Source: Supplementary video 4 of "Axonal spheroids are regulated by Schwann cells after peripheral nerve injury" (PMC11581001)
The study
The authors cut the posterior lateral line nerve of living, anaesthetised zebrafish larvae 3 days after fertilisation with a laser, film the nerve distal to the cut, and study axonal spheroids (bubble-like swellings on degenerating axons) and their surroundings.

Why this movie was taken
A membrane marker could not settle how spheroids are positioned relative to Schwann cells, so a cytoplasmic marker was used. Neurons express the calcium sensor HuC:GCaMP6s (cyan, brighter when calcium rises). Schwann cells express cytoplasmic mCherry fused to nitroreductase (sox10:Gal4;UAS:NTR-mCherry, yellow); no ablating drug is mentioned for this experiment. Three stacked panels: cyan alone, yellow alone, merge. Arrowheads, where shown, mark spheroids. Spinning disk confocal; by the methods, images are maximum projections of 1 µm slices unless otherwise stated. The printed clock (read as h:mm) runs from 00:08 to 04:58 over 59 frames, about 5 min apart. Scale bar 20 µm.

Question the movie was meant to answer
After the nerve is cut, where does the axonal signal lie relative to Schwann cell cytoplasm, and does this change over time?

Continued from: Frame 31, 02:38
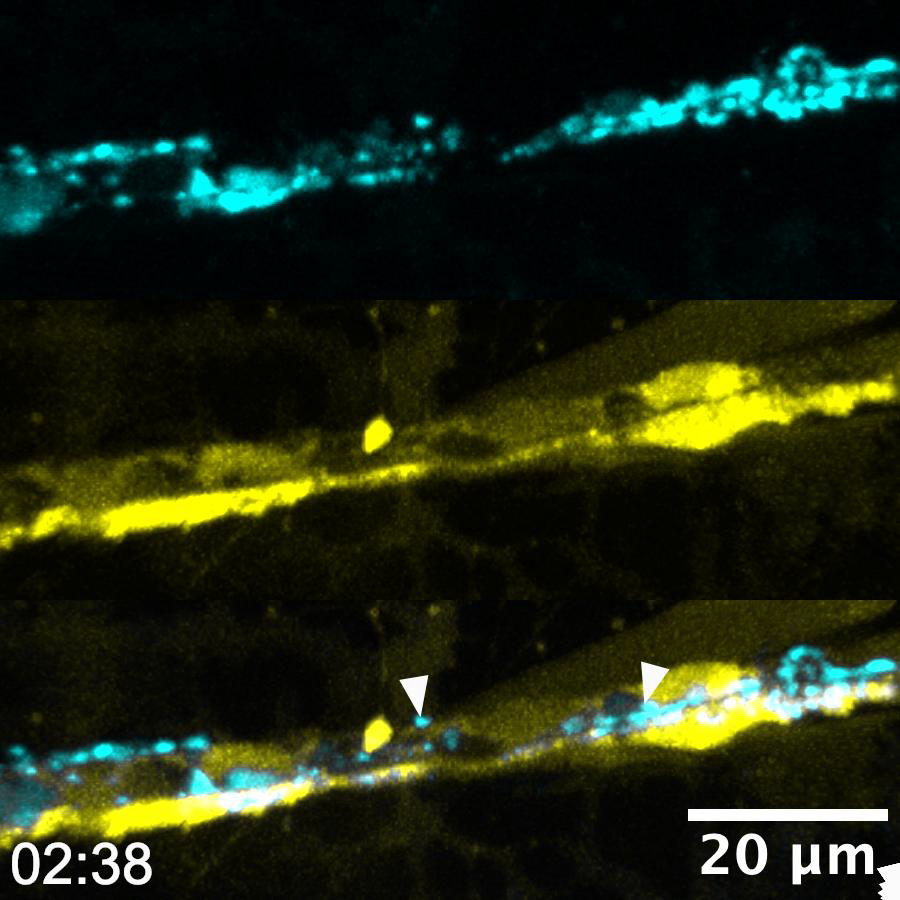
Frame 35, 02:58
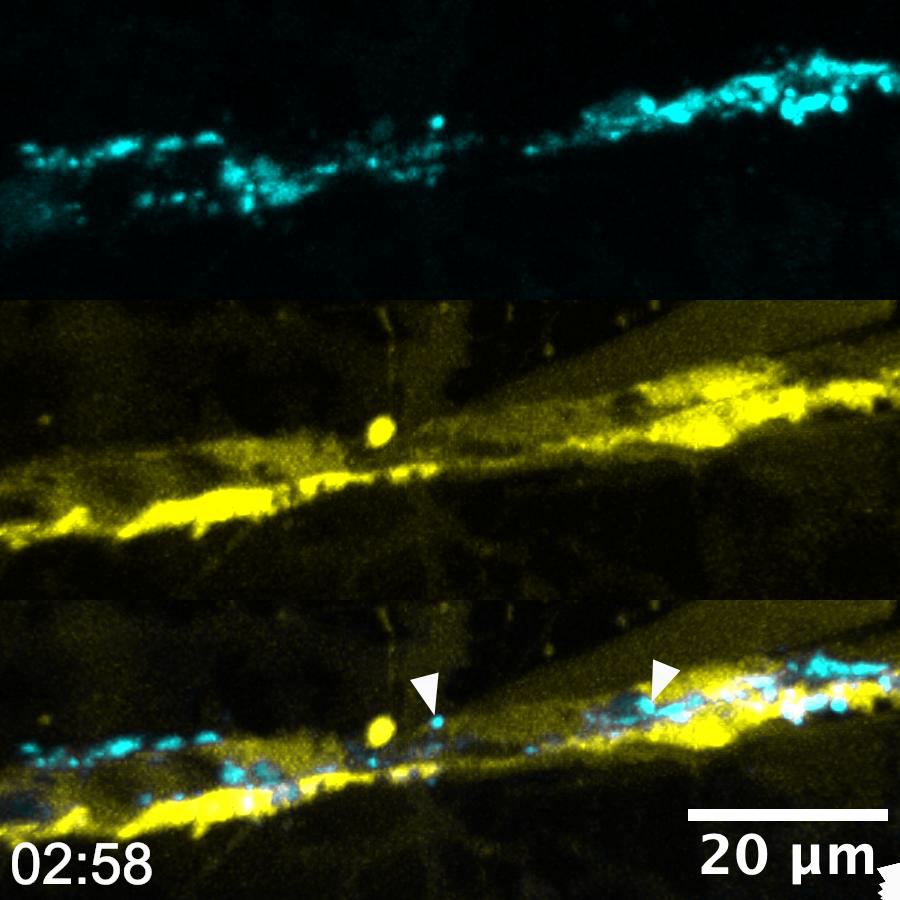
The axons are now largely in the fragmentation phase, with no new continuous strand lighting up. Beside the far Schwann cell, the fading GCaMP6s mass turns granular by 02:48, separates into small spheroids by 02:53 and dims by 02:58, so it does divide after its earlier surface bulging. The diffuse mass farther along fades too, probably through leakage or calcium loss.

Two dark gaps in the dim Schwann layer beside the far cell are distinct at 02:48–02:53. One matches a spheroid and shrinks by 02:58. The other holds little GCaMP6s, but it marks the place where a diffuse swelling lost its signal after 02:13, and it has stayed open since. It probably still holds a remnant without calcium or indicator, rather than a space the Schwann cell has just opened. The far cell's bright end becomes notched and partly breaks from the flank process, suggesting active remodelling.

At the upper paired cell's tapered end the round gap persists around its dim spheroid, so this close fit is lasting. The marked spheroid near the compact body persists at the outer edge of the dim layer without a gap, so positions remain mixed.

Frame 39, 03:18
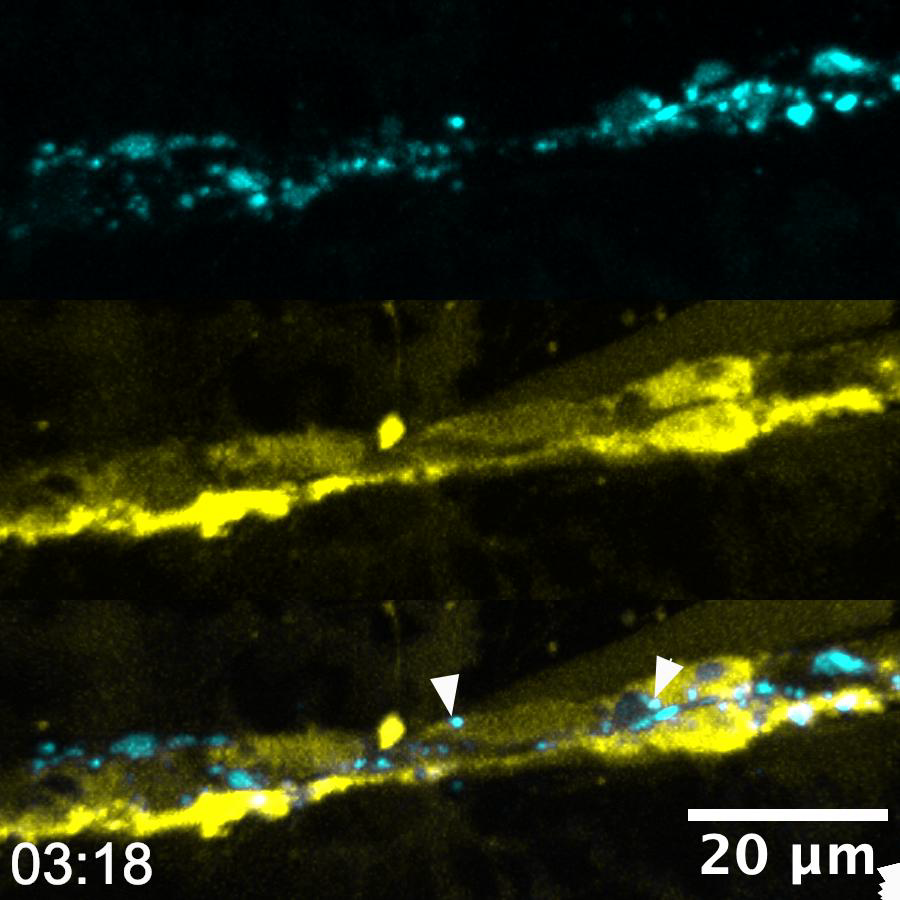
Axon remnants beside the paired Schwann cells now round up into separate spheroids, while Schwann cytoplasm fits around some of them more closely. The thick GCaMP6s-bright mass there stays mostly joined through 03:13, then by 03:18 is distinct large and small spheroids. The change is quick enough to suggest final pinching and resealing of weakened membrane, although a small focus shift may sharpen it.

At the upper cell's tapered end, the round gap still surrounds a large, dim spheroid. A second dim spheroid becomes visible at 03:18 against the outer margin of the same cell, over a darker spot with a thin mCherry rim. It could be enclosed or sitting in a cup; projection would look similar. The cell's other end now stops abruptly beside a dark, mCherry-poor area holding a bright axonal mass.

Two small remnants show opposite relationships. The marked spheroid near the compact body now lies over dim Schwann cytoplasm, which is as bright there as around it, so it leaves no gap. A bead below the flank has left mCherry altogether: it sat over bright cytoplasm until 02:48, but by 03:18 is about 2 µm outside, where mCherry is at background. Some remnants therefore leave the Schwann layer.

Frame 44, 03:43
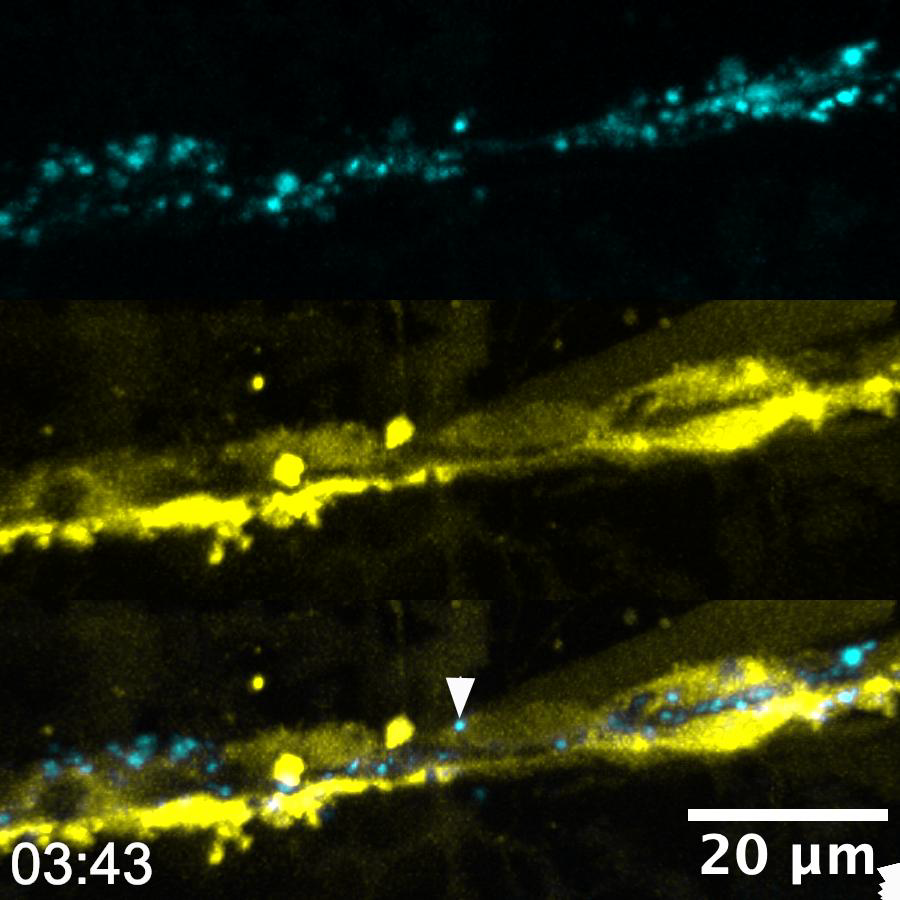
Motile cells probably entered the nerve while axonal spheroids continued to divide. A round mCherry-bright body appears at the edge of view at 03:23. Several lie farther along the bundle by 03:28–03:33, apparently moving over 10 µm in five minutes, then they regroup near the far Schwann cell. That pace and back-and-forth path suggest phagosomes inside otherwise unlabelled macrophages carrying ingested Schwann material, though motile sox10-lineage cells or fragments are possible. By 03:43 one body touches a GCaMP6s-filled spheroid that has shifted a few micrometres, but uptake is not shown.

The far Schwann cell meanwhile puts out short, knobbly protrusions away from the axons, and its bright cytoplasm nearly parts. Beside the paired cells, the large spheroids give way to smaller beads, many now in an elongated cleft between the two cells. The tapered-end gap, present since 01:53, shrinks by 03:43 as its dim spheroid fades, whereas the second dim spheroid stays in a notch on the upper cell's outer margin. From 03:23 a gap about 1 µm wide in the thin flank near the compact body also coincides with a GCaMP6s-positive remnant. The marked spheroid lies over dim Schwann cytoplasm without a gap, while the bead below the flank stays outside mCherry.

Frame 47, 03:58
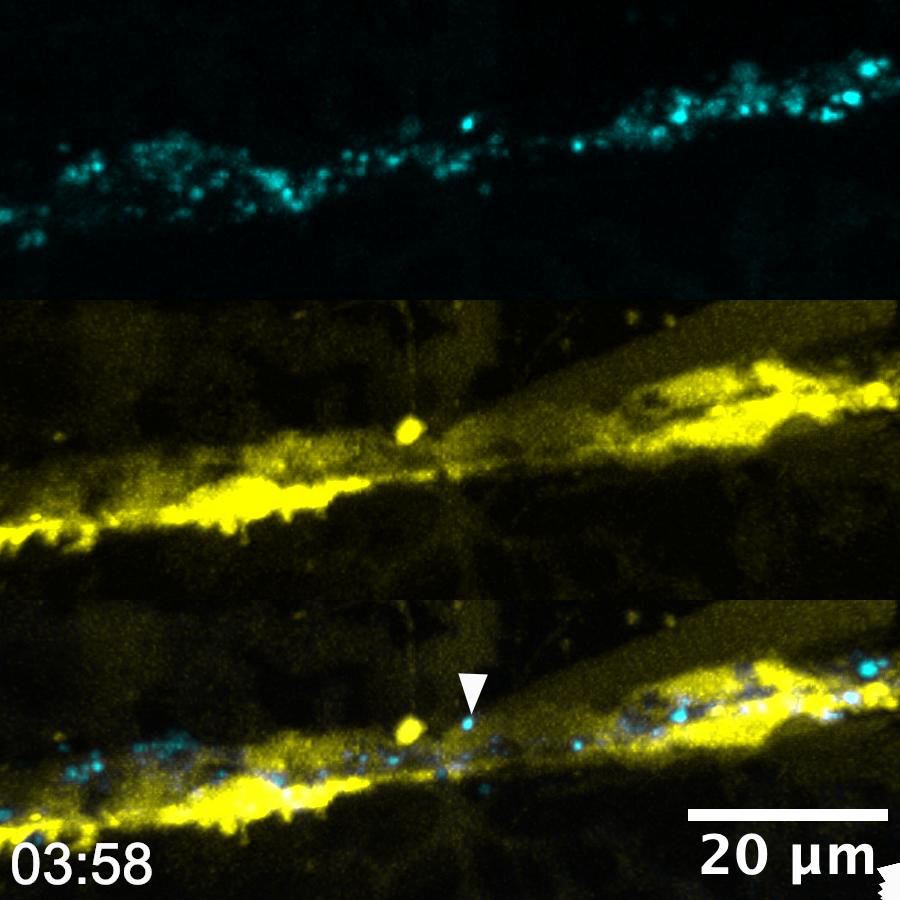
The motile visitors have left, and the far Schwann cell has pulled itself back together while axon remnants beside it become finer. The round mCherry body that touched a GCaMP6s-filled spheroid is gone by 03:48, yet the spheroid remains, which argues against that contact having removed it. A bright body just outside the nerve at 03:48 has also gone by 03:53, consistent with fast-moving phagocytes carrying labelled material, though their identity is still unproven.

The far Schwann cell's nearly parted cytoplasm is continuous by 03:48, then thickens and shortens its protrusions, so this was reversible remodelling rather than breakage. By 03:53 the spheroid becomes irregular against that bright cytoplasm, then dims into smaller pieces along its edge, probably through division or collapse. Farther along, distinct spheroids fade into a granular cluster, while a dark gap with little GCaMP6s mostly fills.

Between the paired cells, small spheroids still occupy the cleft. The marked spheroid persists without a clear gap.

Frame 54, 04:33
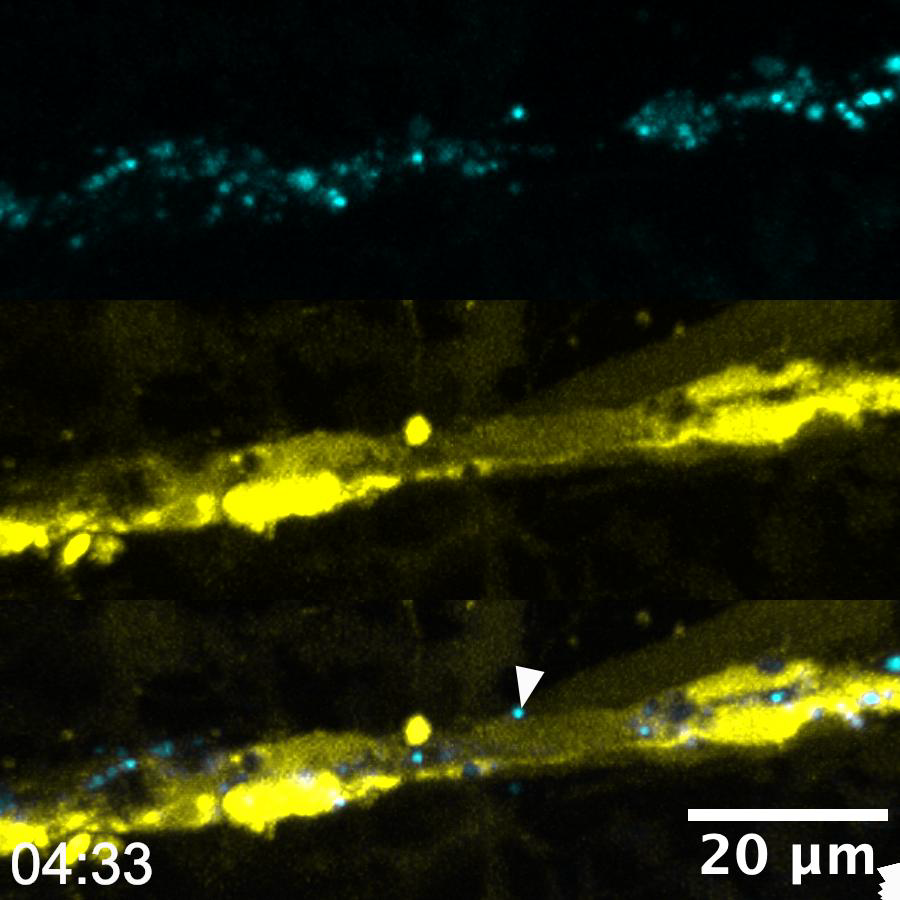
Schwann cytoplasm now forms a lacy mesh around axon remnants at the upper paired cell's tapered end, the clearest sign yet that it surrounds them. From 04:18 several small round gaps there separate more distinctly, some holding dim GCaMP6s. The gap in the thin flank below the compact body has held its GCaMP6s-positive remnant since 03:23, and a dim spheroid has stayed in a notch on the upper cell's outer margin since 03:18, so some close fits last over an hour. They could be fragments taken into Schwann phagosomes or pressed between thin processes; projection cannot decide.

The cleft between the paired cells opens sharply at 04:03, then narrows while still holding spheroids. The marked spheroid slides about 4 µm relative to the compact body, but about 3 µm relative to the surrounding tissue, because that body itself lags. It now sits at the outer margin of the dim layer, no longer well over cytoplasm. Remnants may be pulled or carried, leaving the stretch between almost free of signal.

Beyond the far cell, mCherry-bright granules gather at the nerve edge from 04:03, form a ring at 04:13 and mostly disperse by 04:18, perhaps a visiting phagocyte or Schwann protrusions. The far cell contracts into a compact mass, and an mCherry-bright oval appears outside the nerve at 04:33, perhaps another motile visitor.

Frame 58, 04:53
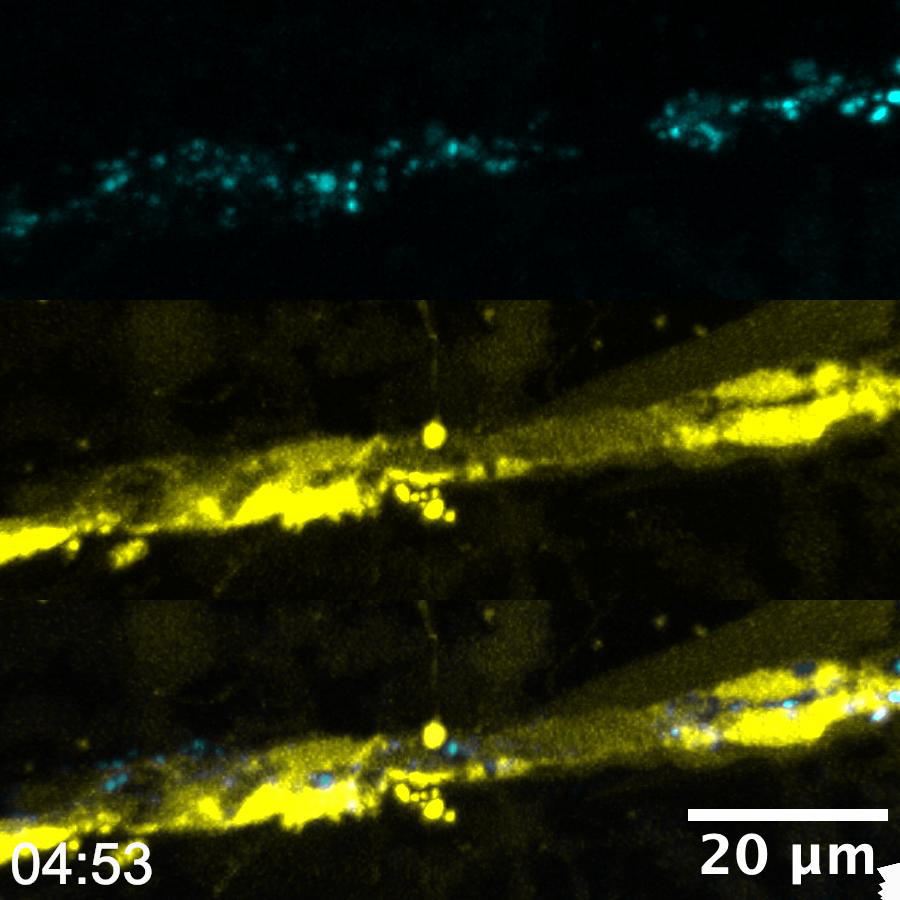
A group of mCherry-bright bodies now travels along the degenerating nerve as a unit, best explained by phagosomes inside one otherwise unlabelled macrophage. The bodies cluster outside the nerve at 04:38, cross it as an angular body with smaller pieces by 04:43, and reach the area beside the compact body by 04:48, covering roughly 20 µm in five minutes. They then slow and gather as round beads along the nerve edge. This strengthens the phagocyte reading, although the carrier cell itself is unseen.

The marked spheroid persists through 04:43 and is gone by 04:48, as the group arrives still some 10 µm away. An unseen part of that cell may have engulfed it, with acidity then dimming GCaMP6s, but rupture, calcium loss or focus could also explain this.

The far Schwann cell becomes jagged, and its tapered end withdraws by 04:53, perhaps disturbed by the visitor. A spheroid that had overlapped it now sits in a notch. Between the paired cells, remnants stay in a narrow cleft.

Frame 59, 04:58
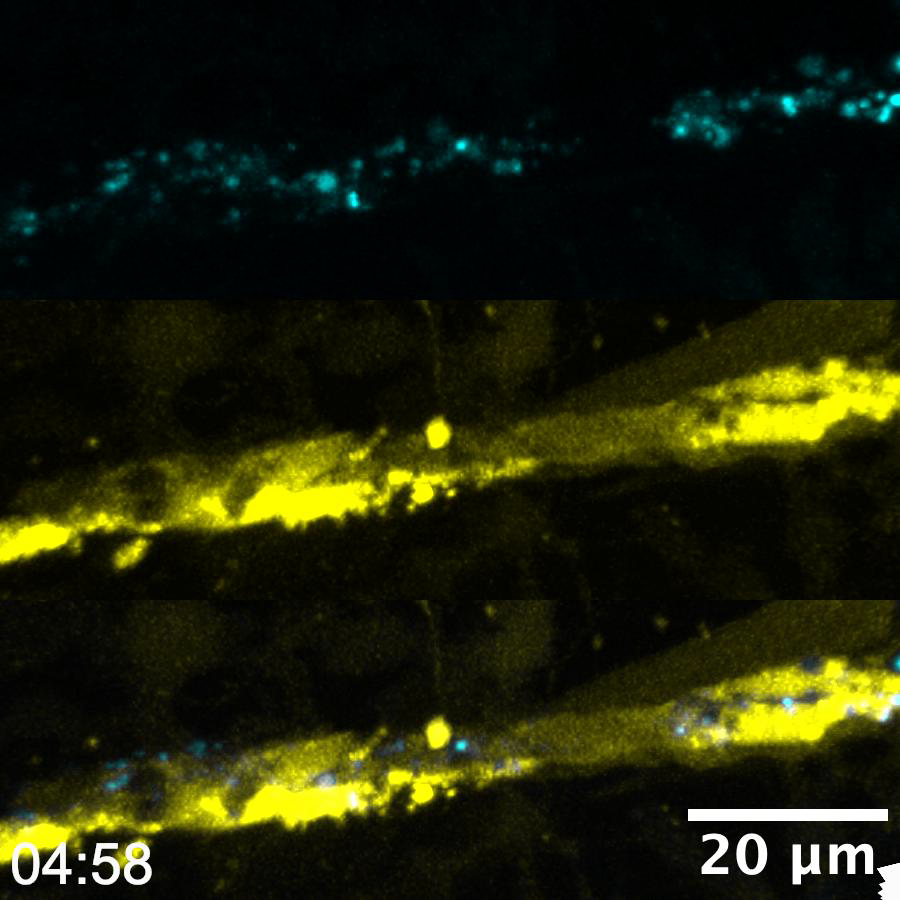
Axon remnants persist to the end of the movie, while Schwann cytoplasm keeps changing its fit around some of them. The spheroid in the far Schwann cell's notch stays bright with GCaMP6s, but mCherry now overlaps it and its dark gap largely disappears. Cytoplasm has probably moved over or under it, so that fit was short-lived. By contrast, the dim spheroid on the upper paired cell's outer margin still sits in the notch it has occupied since 03:18. Farther along, a round gap in the dim layer sharpens with little GCaMP6s inside, perhaps around a remnant without indicator or an unlabelled cell.

The travelling mCherry bodies draw into one larger body with a few small pieces against the nerve edge, consistent with a phagocyte pausing there, though uptake is not shown. The upper paired cells' mesh end withdraws slightly, and their cleft narrows around persistent spheroids.

Across the axon-free stretch, dim mCherry remains continuous, so Schwann cytoplasm outlasts the axons there. Overall, axonal signal shifts from lying mostly beside bright cytoplasm to occupying gaps, notches and clefts, some brief and some lasting over an hour, while at least one bead ended up outside mCherry; full enclosure remains unproven in projection.

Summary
Severed lateral line axons pass, one or a few at a time, from intact to calcium-loaded to fragmented, while their Schwann cells survive and reshape. At 00:08 GCaMP6s is dim and continuous along smooth axons. A single strand brightens along its visible length by 00:43 and becomes spheroids by 00:53; other strands follow, and most of the bundle is involved by 01:38. The last continuous strand lights up at 01:58 and breaks up by 02:13. In these axons the late calcium rise depends on Sarm1 (PMC6992705), so NAD loss is the probable trigger; how membrane bulges is less settled, since cultured mouse axons form spheroids without SARM1, needing NAD, Rho and actin (PMC7508847). The movie shows only calcium and shape. From 02:23 swellings divide or fade, and by 02:58 fragmentation dominates. Schwann cytoplasm forms gaps from 01:38, some brief and some lasting over an hour, and a mesh around remnants from 04:18. Motile mCherry bodies, perhaps inside phagocytes, visit at 03:23–03:53 and 04:38–04:58. Fragments remain at 04:58, but one stretch is nearly cleared while its dim mCherry persists.

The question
The movie answers this partly. Axonal signal lies mainly beside the brightest Schwann cytoplasm, overlapping fainter mCherry, at 00:08. Early spheroids are mixed: at 01:53 some border or bulge beyond bright cytoplasm, while one fills a notch at the upper paired cell that becomes a rounder gap by 01:58 and lasts to about 03:38. Later, a dim spheroid stays in a notch on that cell from 03:18 to the end, a remnant coincides with a gap in the thin flank from 03:23 to 04:53, and others occupy clefts and mesh. So the fit becomes closer in places and can be stable, although other gaps fill. The marked spheroid near the compact body moves from the edge of the dim layer to lie over it (about 03:18–04:08) and back to its margin, never with a gap; another bead leaves mCherry entirely by 03:18. Schwann cells do engulf lateral line fragments in other work (PMC4457030), but this projection cannot distinguish enclosure from indentation or overlap.

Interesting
First, neighbouring axons enter the high-calcium state over an hour apart, and one swelling was present before its strand became strongly bright (01:53–01:58). Each axon may run its own NAD-loss clock, and swelling may not require a high calcium signal. I am confident of the staggering, less so of the order, because a strand at 01:03 shared its path and a swelling with one that had beaded at 00:53. Sparse axon labelling with a calcium-independent fill would test it.

Second, grouped mCherry bodies travel roughly 20 µm in five minutes (04:43–04:48), suggesting macrophages carrying Schwann material; in this nerve leukocytes are reported as the main removers of axon debris (PMC3780720). The motion is clear; the identity is only probable. A macrophage reporter such as mpeg1, with macrophage depletion, would test it.

Third, Schwann gaps can outlast the GCaMP6s signal inside them. Beside the far cell, a gap over a diffuse swelling stays open from 02:18 to beyond 02:58 while its signal falls about tenfold. Fading may therefore mean lost calcium or indicator rather than a vanished remnant. The gap is clear; its contents are uncertain. An axonal membrane marker, a phagosome or acidity reporter and optical sections would separate these.

